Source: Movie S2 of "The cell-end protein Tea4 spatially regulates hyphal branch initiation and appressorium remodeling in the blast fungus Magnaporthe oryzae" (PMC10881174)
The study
The authors use live fluorescence imaging and gene deletion to ask what the cell-end (polarity marker) proteins Tea1 and Tea4 do in the fungus's infection cell (appressorium) and in its growing hyphae, including cross-wall (septum) formation and branching.

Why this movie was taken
It is part of the description of Tea1 in hyphae, and follows one hypha during a period in which it forms septa. Tea1-GFP (green) reports the cell-end protein Tea1; Sep5-RFP (magenta) reports the septin Sep5, a cytoskeletal protein. No deletion is named in the caption, so the strain is presumably otherwise wild type. Hyphae were cut from the edge of a plate culture and imaged on a cover glass at room temperature. The same hypha is shown as a 3D view in a white box, in three rows: merge (top), Tea1 only (middle), Sep5 only (bottom). 61 frames cover 3 h, about 3 min apart; clock at bottom right; scale bar 7 µm.

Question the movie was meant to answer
Where and when do Tea1 and Sep5 appear in the hypha during septum formation, and how does each signal change over time?

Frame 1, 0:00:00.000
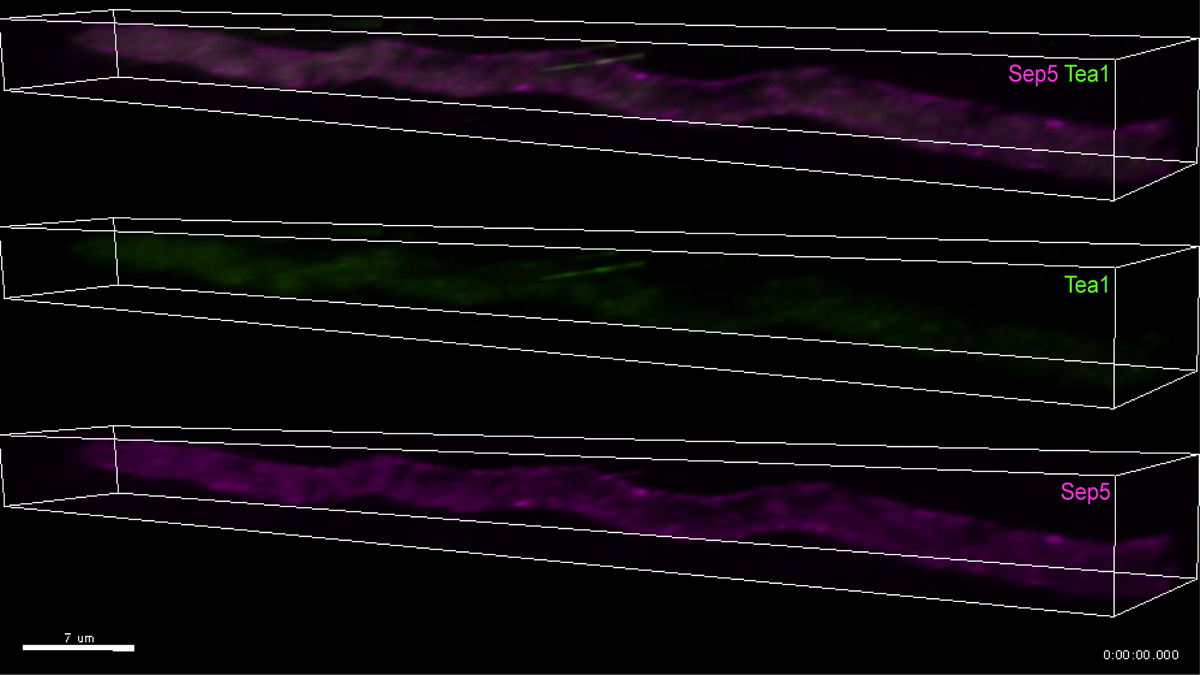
A blast-fungus hypha is a walled tube that grows at its tip and is divided into compartments by septa. To build one, filamentous fungi typically assemble an actomyosin ring at the cortex, and membrane and wall then grow inward behind it, usually leaving a central pore. Septins are GTP-binding proteins that polymerise into filaments on the inner face of the plasma membrane, where they scaffold other proteins and limit their diffusion; in many fungi they gather at division sites. Tea1 is a kelch-repeat protein that, in fission yeast, microtubules carry to cell ends to mark where growth should occur. The movie asks whether Tea1 also comes to septa, and in what order relative to Sep5.

At the start, this stretch of hypha shows no sign of an active division site: neither protein forms a band across it. Sep5 is spread through the cytoplasm, with somewhat stronger signal along the cortex and a few small cortical patches, probably local septin assemblies, though nothing yet marks them as future septa. Tea1 is faint and diffuse, partly perhaps autofluorescence. The hypha seems to run out of the imaged box at both ends, so no growing tip is in view and the lack of a Tea1 cap says nothing about tips. The thin oblique streak at mid-length runs exactly along the box's depth axis, so it is probably a detector defect and not part of the hypha.

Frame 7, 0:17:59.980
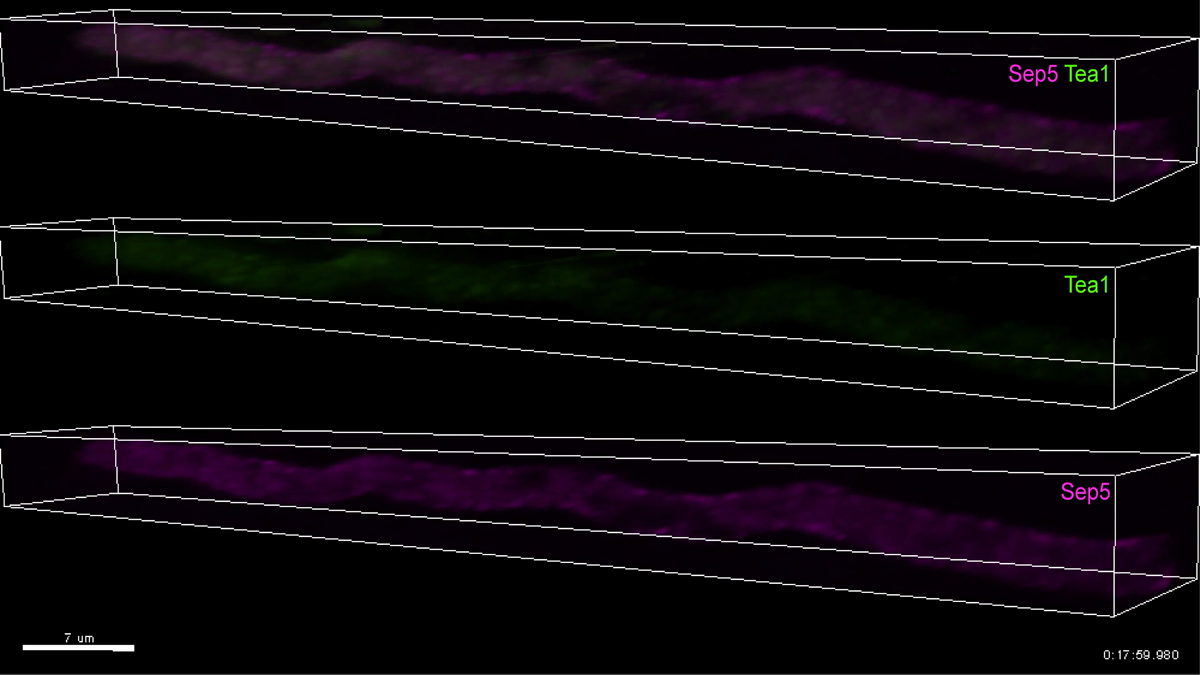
The hypha is still in the interval before septation: over these 18 minutes neither Sep5 nor Tea1 gathers into a band across it. Sep5 remains mostly cytoplasmic, and its small cortical patches brighten and fade at different places along the sides within one or two 3-minute steps, none holding its position long enough to look like a division site. That turnover suggests short-lived septin clusters forming and dispersing on the membrane, as expected if the local cue that would stabilise a ring is still missing, although patches drifting along the cortex would look similar at this sampling.

Tea1 stays faint and diffuse. In one mid-length stretch both signals fall by about 40%, leaving a dim gap, probably because a vacuole or other large organelle has moved in and displaced the cytoplasm. Elsewhere Sep5 drops by up to about 20%, more likely through bleaching than protein loss, while diffuse Tea1 changes little. The hypha's outline is essentially unchanged, so this stretch shows no branch; tip growth cannot be judged because no tip is in view.

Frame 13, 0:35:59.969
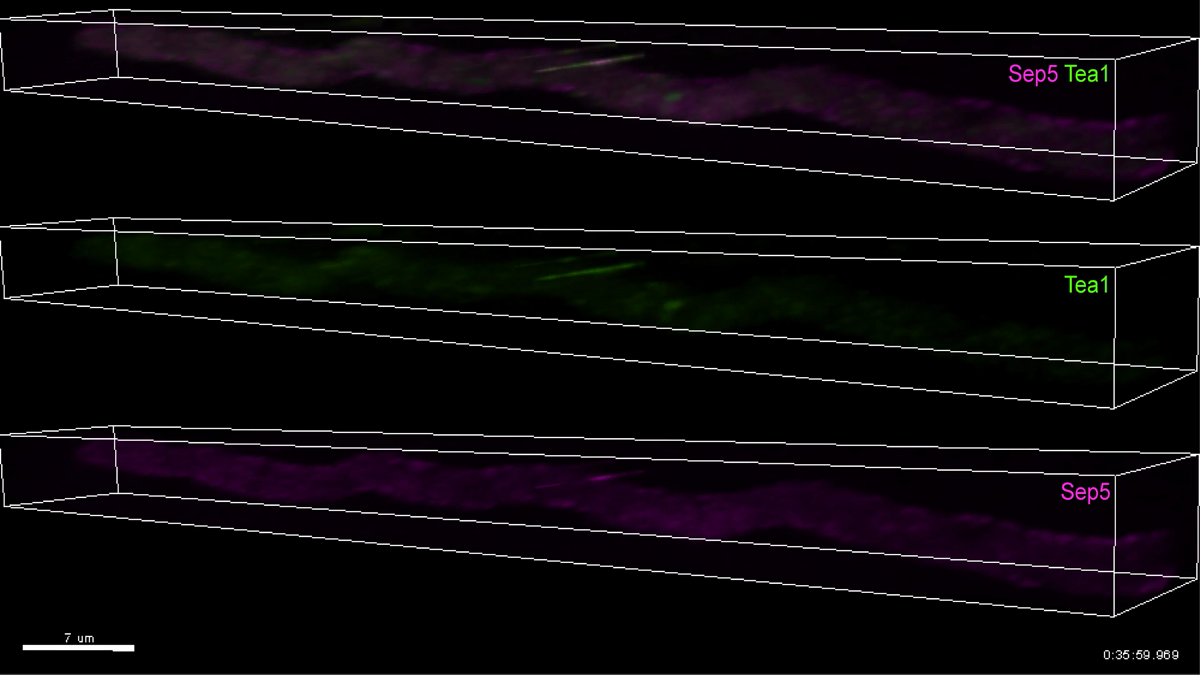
The hypha is still without a division ring, and its main change is internal: the dim mid-length gap persists until 33 minutes and then refills with both diffuse signals by 36, probably because the vacuole or other organelle that excluded cytoplasm has moved away. At 36 minutes Tea1 also forms one small, compact spot in this refilled stretch that was absent 3 minutes earlier. Because it appears together with the returning cytoplasm, it may simply have been carried in, either as a passing Tea1 cluster, perhaps on microtubules as in fission yeast, or as an autofluorescent organelle. Sep5 has no matching spot or band there.

A spot seen in one frame cannot be read as a division site. Persistence, or spread into a band across the hypha, would favour that. Elsewhere, Sep5 remains mostly diffuse and keeps fading, most likely through bleaching, while its cortical patches become fewer and fainter. No branch appears.

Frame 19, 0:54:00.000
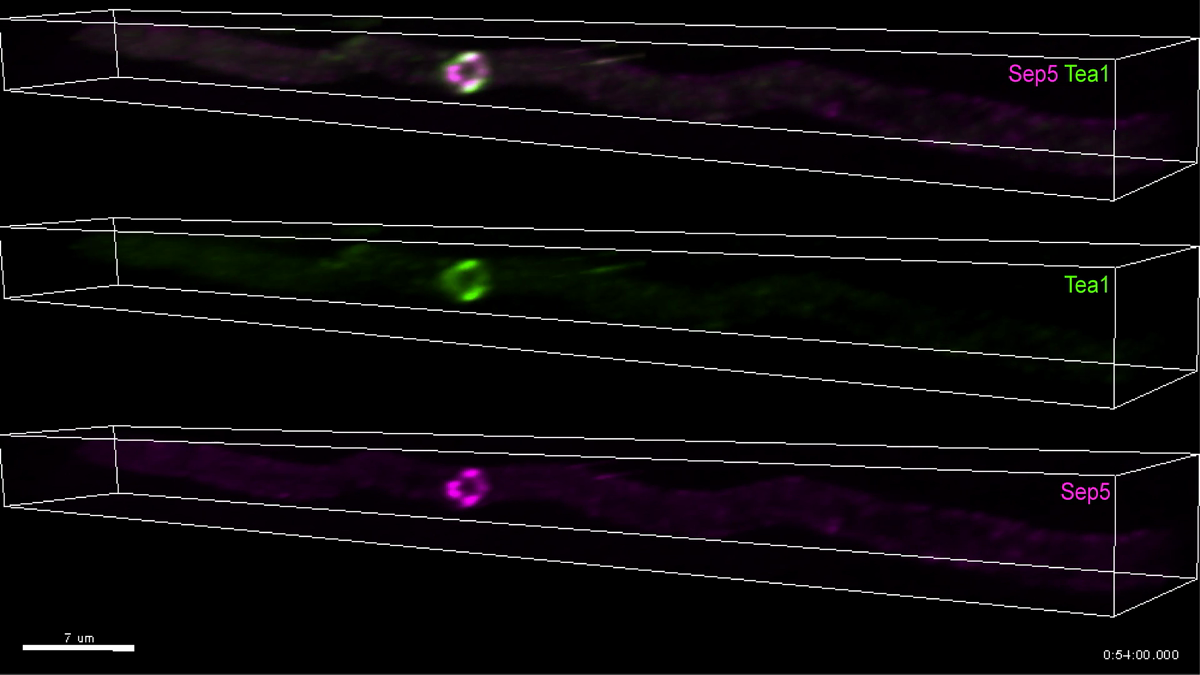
The hypha has now assembled a division ring, and Sep5 organises there visibly before Tea1. At 48 minutes Sep5 already traces a thin ring around most of the circumference, much the brightest on one side, and by 51 minutes it is stronger and more even. Tea1, barely above background at 48 minutes, traces the same ring faintly at 51 and strongly by 54. Assembly is therefore abrupt after a long quiet period. The septins may scaffold Tea1 recruitment, but both could be following an earlier actomyosin ring, which is unlabelled here; in Neurospora, an actomyosin tangle occupies the site more than 5 minutes before membrane ingrowth (PMC4011870).

By 54 minutes the Sep5 ring has narrowed by roughly 30% and thickened into several bright segments around a dark centre, so inward movement has probably begun. Tea1 reaches farther out and is strongest on two opposite sides. Tea1 thus becomes bright just as Sep5 starts to contract, and the two share the site without matching exactly.

The Tea1 spot of 36 minutes lay more than 10 µm from this site, and it and similar spots had faded by 45 minutes, so it did not mark the division plane.

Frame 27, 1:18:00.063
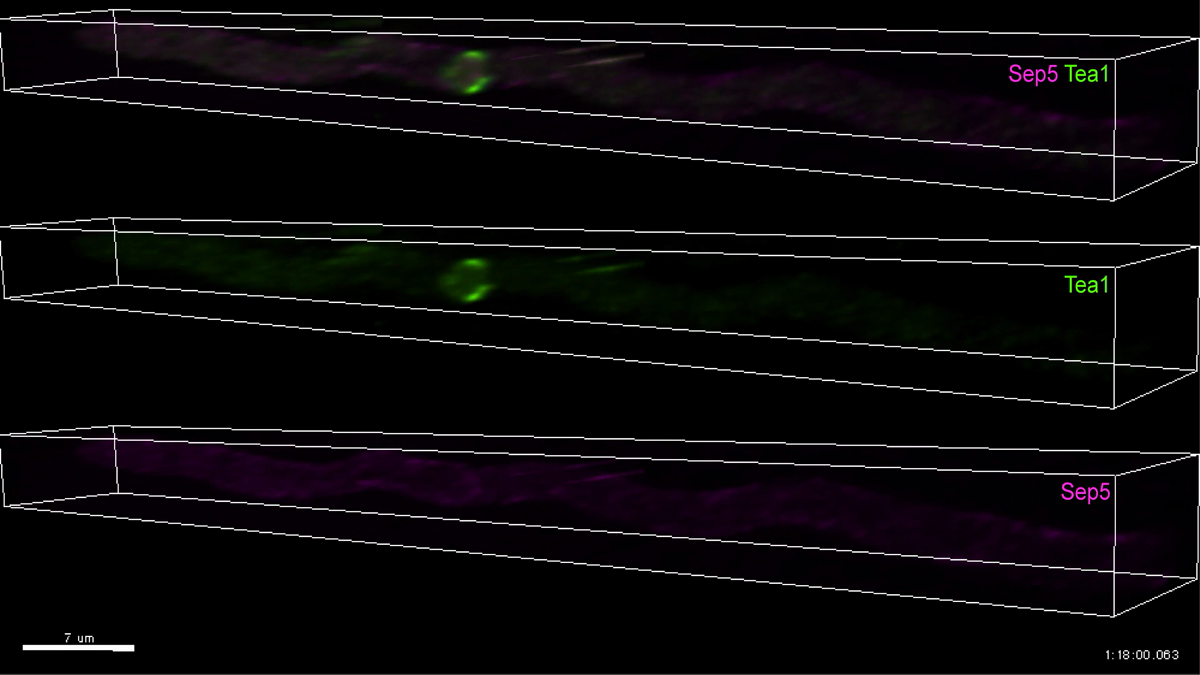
The hypha has probably passed through the ingrowth phase of septation, and the two proteins now part ways. By 57 minutes Sep5 loses its open centre and becomes a compact, barred cluster, as expected if septins follow the inward-growing membrane, though septins spreading across the new septal membrane would look similar. Sep5 then leaves quickly: by 63 minutes it is reduced to a few spots inside the Tea1 outline, and by 66 it is nearly gone, leaving only weak traces that are barely above the cytoplasm by 78. Because cytoplasmic Sep5 persists, this is disassembly or dispersal rather than bleaching.

Tea1 also fills in at 57 minutes, so some of it spreads over the septal plane while the rest stays at the rim. It dims by 63 but remains at the site. From 66 minutes it is strongest at the rim, with uneven bright segments that vary, and at 78 its ring is about as wide as at 51. Tea1 therefore probably remains where septum meets side wall, and no longer needs a dense Sep5 ring to stay there. Neither label shows whether the septum is complete or keeps a pore.

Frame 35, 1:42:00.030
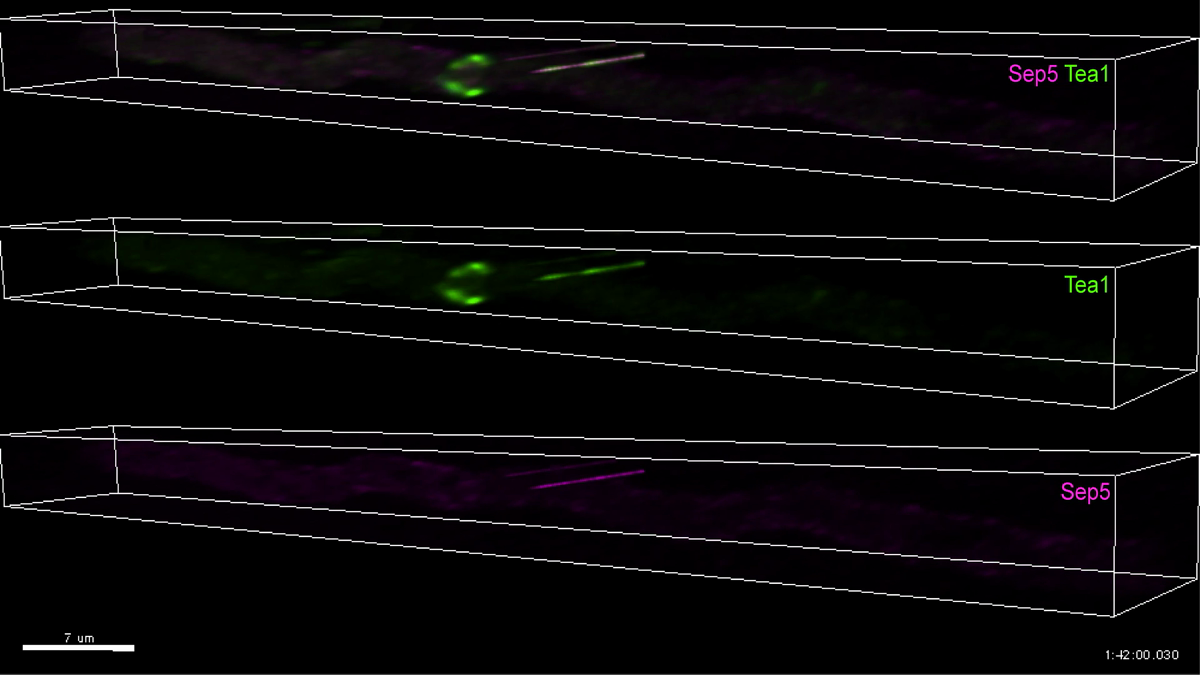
The hypha now holds Tea1 stably at the septum's outer edge while Sep5 stays away. Over 24 minutes the Tea1 ring keeps its width, so it is not riding inward on a constricting membrane but is probably anchored to the cortex where septum meets side wall. Its faint interior signal clears, and from about 84–87 minutes Tea1 concentrates into bright arcs on opposite sides, leaving one side weak, so the ring reads as a C. That side was nearly as bright as its opposite at 54 minutes and still comparable at 81, so Tea1 is probably being lost or clustering away from it. The gap faces along the depth axis, however, where resolution is poorest, and weaker detection there could exaggerate it. No Sep5 band returns, so Tea1 outlasts dense septin by over half an hour. In fission yeast, Tea1 marks ends made by division; here it might similarly mark the septum, but no branch appears.

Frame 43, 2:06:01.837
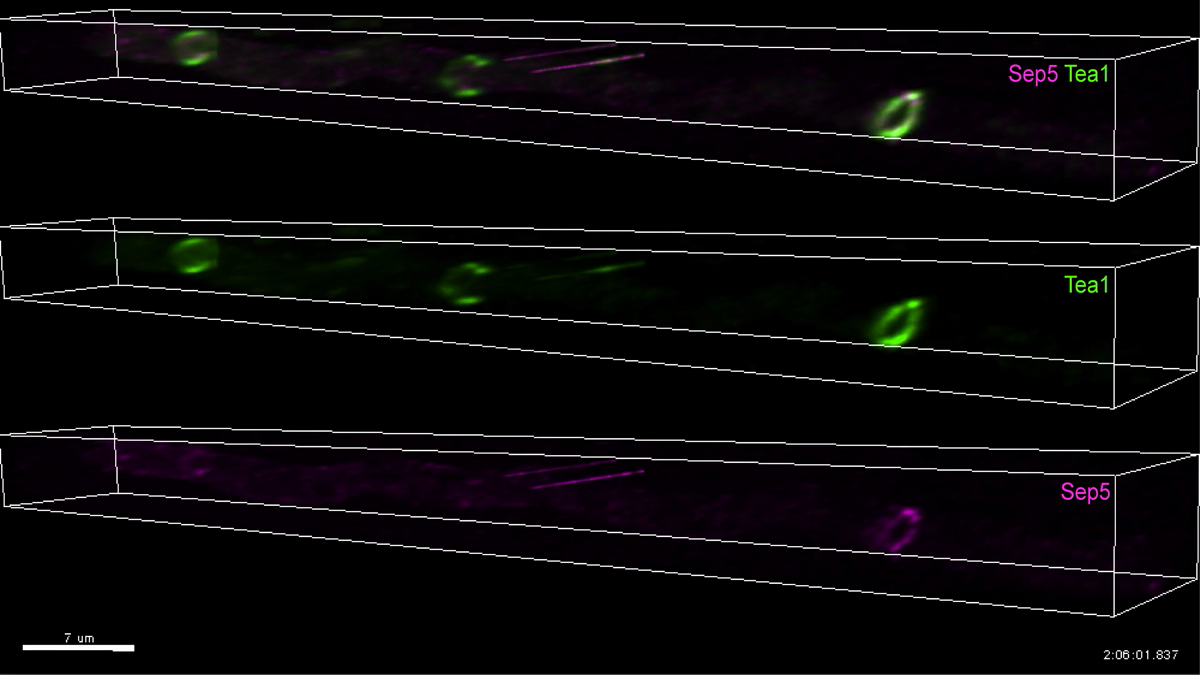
The hypha is now dividing the compartments on both sides of the first septum, and both new septa repeat its programme. On one flank, Sep5 outlines a faint ring by 1:48 and a brighter partial one by 1:51, when Tea1 is only just detectable. At 1:54 Tea1 becomes bright at full width, while the Sep5 ring inside it is already about 40% narrower. At 1:57 Sep5 is a compact central mass, which strengthens the case that septins follow the ingrowing membrane. Some Tea1 fills the septal plane from 1:57 to 2:03, but most resolves to a rim by 2:06; Sep5 has largely gone by 2:03. This ring is cut off on one side, probably by the limit of the imaged depth.

On the other flank, Sep5 spots appear at or near the future site from 1:57. At 2:03 Tea1 is a faint haze and Sep5 a faint outline with one spot; by 2:06 both form bright open rings, about 12 minutes behind the other site. This near-coincidence might reflect nuclear divisions in sister compartments, but nuclei are unlabelled.

The first septum keeps its C-shaped Tea1 ring without Sep5, but its signal falls to about half between 1:42 and 2:06, as the new sites fill. It may be losing Tea1 to them from a shared pool, though a focus change is possible; the summed rim signal rises, so the new rings must also draw on Tea1 from elsewhere.

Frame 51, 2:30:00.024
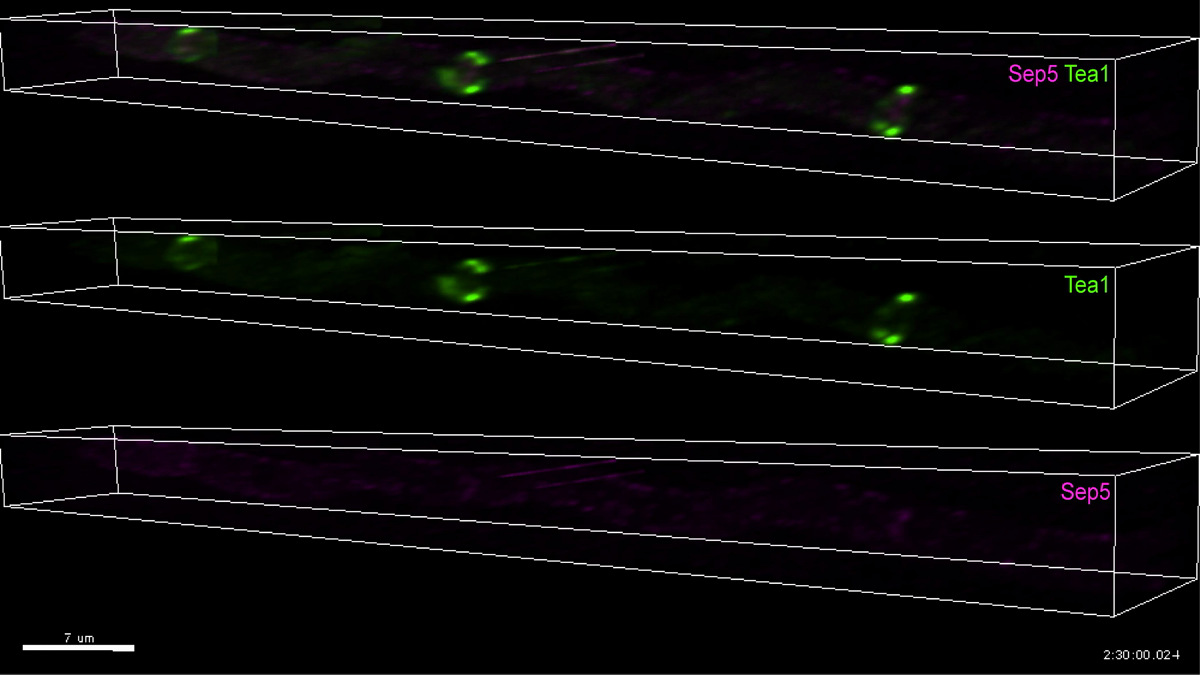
The third septum now completes the same sequence, and it gives the clearest view yet of Sep5 moving inward. The open Sep5 ring becomes a bar inside the wider Tea1 signal by 2:09, shortens at 2:12, shrinks to a small central spot by 2:15, and is barely detectable by 2:21. Shrinkage to a central spot fits septins riding the edge of the ingrowing membrane better than septins spreading over the new septum; in the mushroom Coprinopsis, septins and actin likewise lie at the inner edge of the growing septum (PMC10287680). The spot may mark a closing centre or pore, but membrane and wall are unlabelled.

Tea1 instead stays at full width. It briefly fills the interior at 2:09–2:15, then clears and resolves into bright foci on opposite sides of the rim. The stretches between them were bright at 2:06, so optics alone does not explain the change, and Tea1 is probably clustering or being lost there. Yet the first septum has its bright foci on the same two sides and is weak on the same side in depth, so poorer detection along the depth axis must shape part of the pattern.

Tea1 at the first septum brightens again by 2:24–2:27, so its earlier dimming was not steady bleaching or loss; Tea1 may still exchange or be recruited there. The second septum's rim fades to mostly one focus. No branch or new Sep5 ring appears.

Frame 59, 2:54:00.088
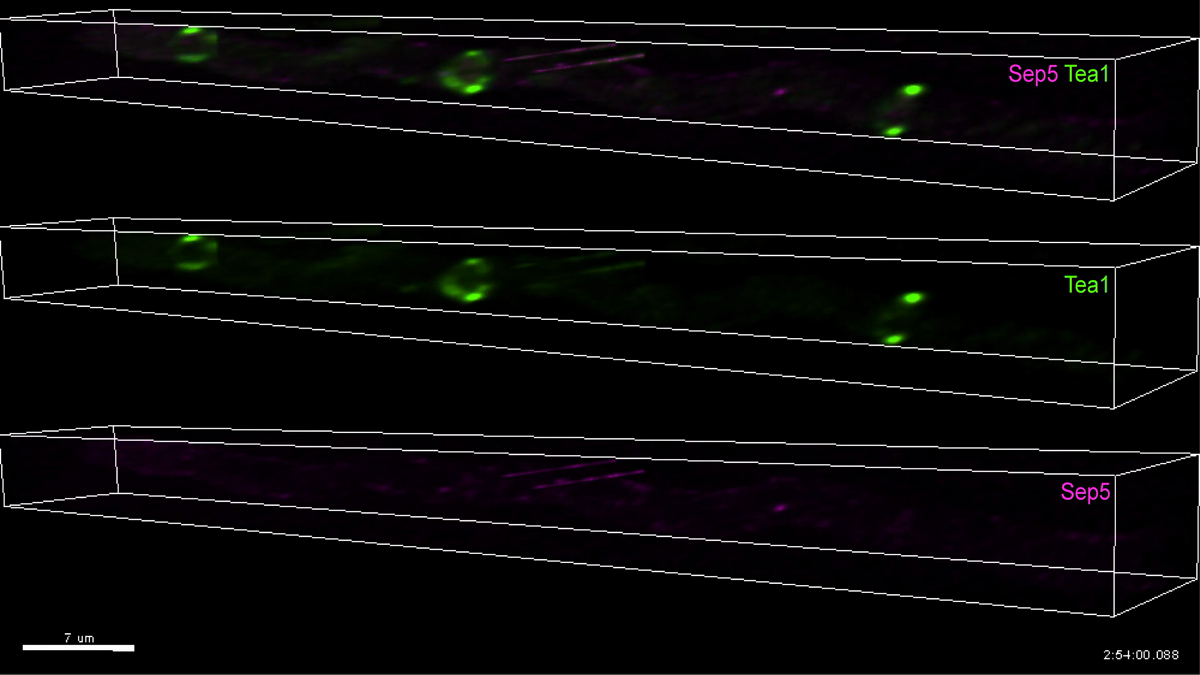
The hypha has entered a maintenance phase: it keeps Tea1 at all three septa without starting another division ring. The third septum's Tea1 fluctuates, showing a fuller rim at 2:33 and small foci on the arc between its two bright opposite foci at 2:48–2:51, but by 2:54 it is mainly the two foci with only a weak arc. Because intermediate foci come and go, this does not look like steady clustering, and poorer depth resolution would also favour a two-spot look.

Tea1 at the older septa is not simply decaying. The second septum regains signal on the side opposite its one strong focus, and the first septum's rim looks more nearly closed, so the C-shaped gap was not a fixed loss. Redistribution or exchange with a cytoplasmic pool could explain both.

Sep5 keeps a weak, fluctuating trace inside the third septum, still slightly above the nearby cytoplasm at 2:54. A Sep5 spot in the compartment between the first and third septa, clearest at 2:42, 2:48 and 2:54, varies in brightness and position and is nearly absent at 2:51; without spread around the cortex or a Tea1 partner, it is not yet a division site.

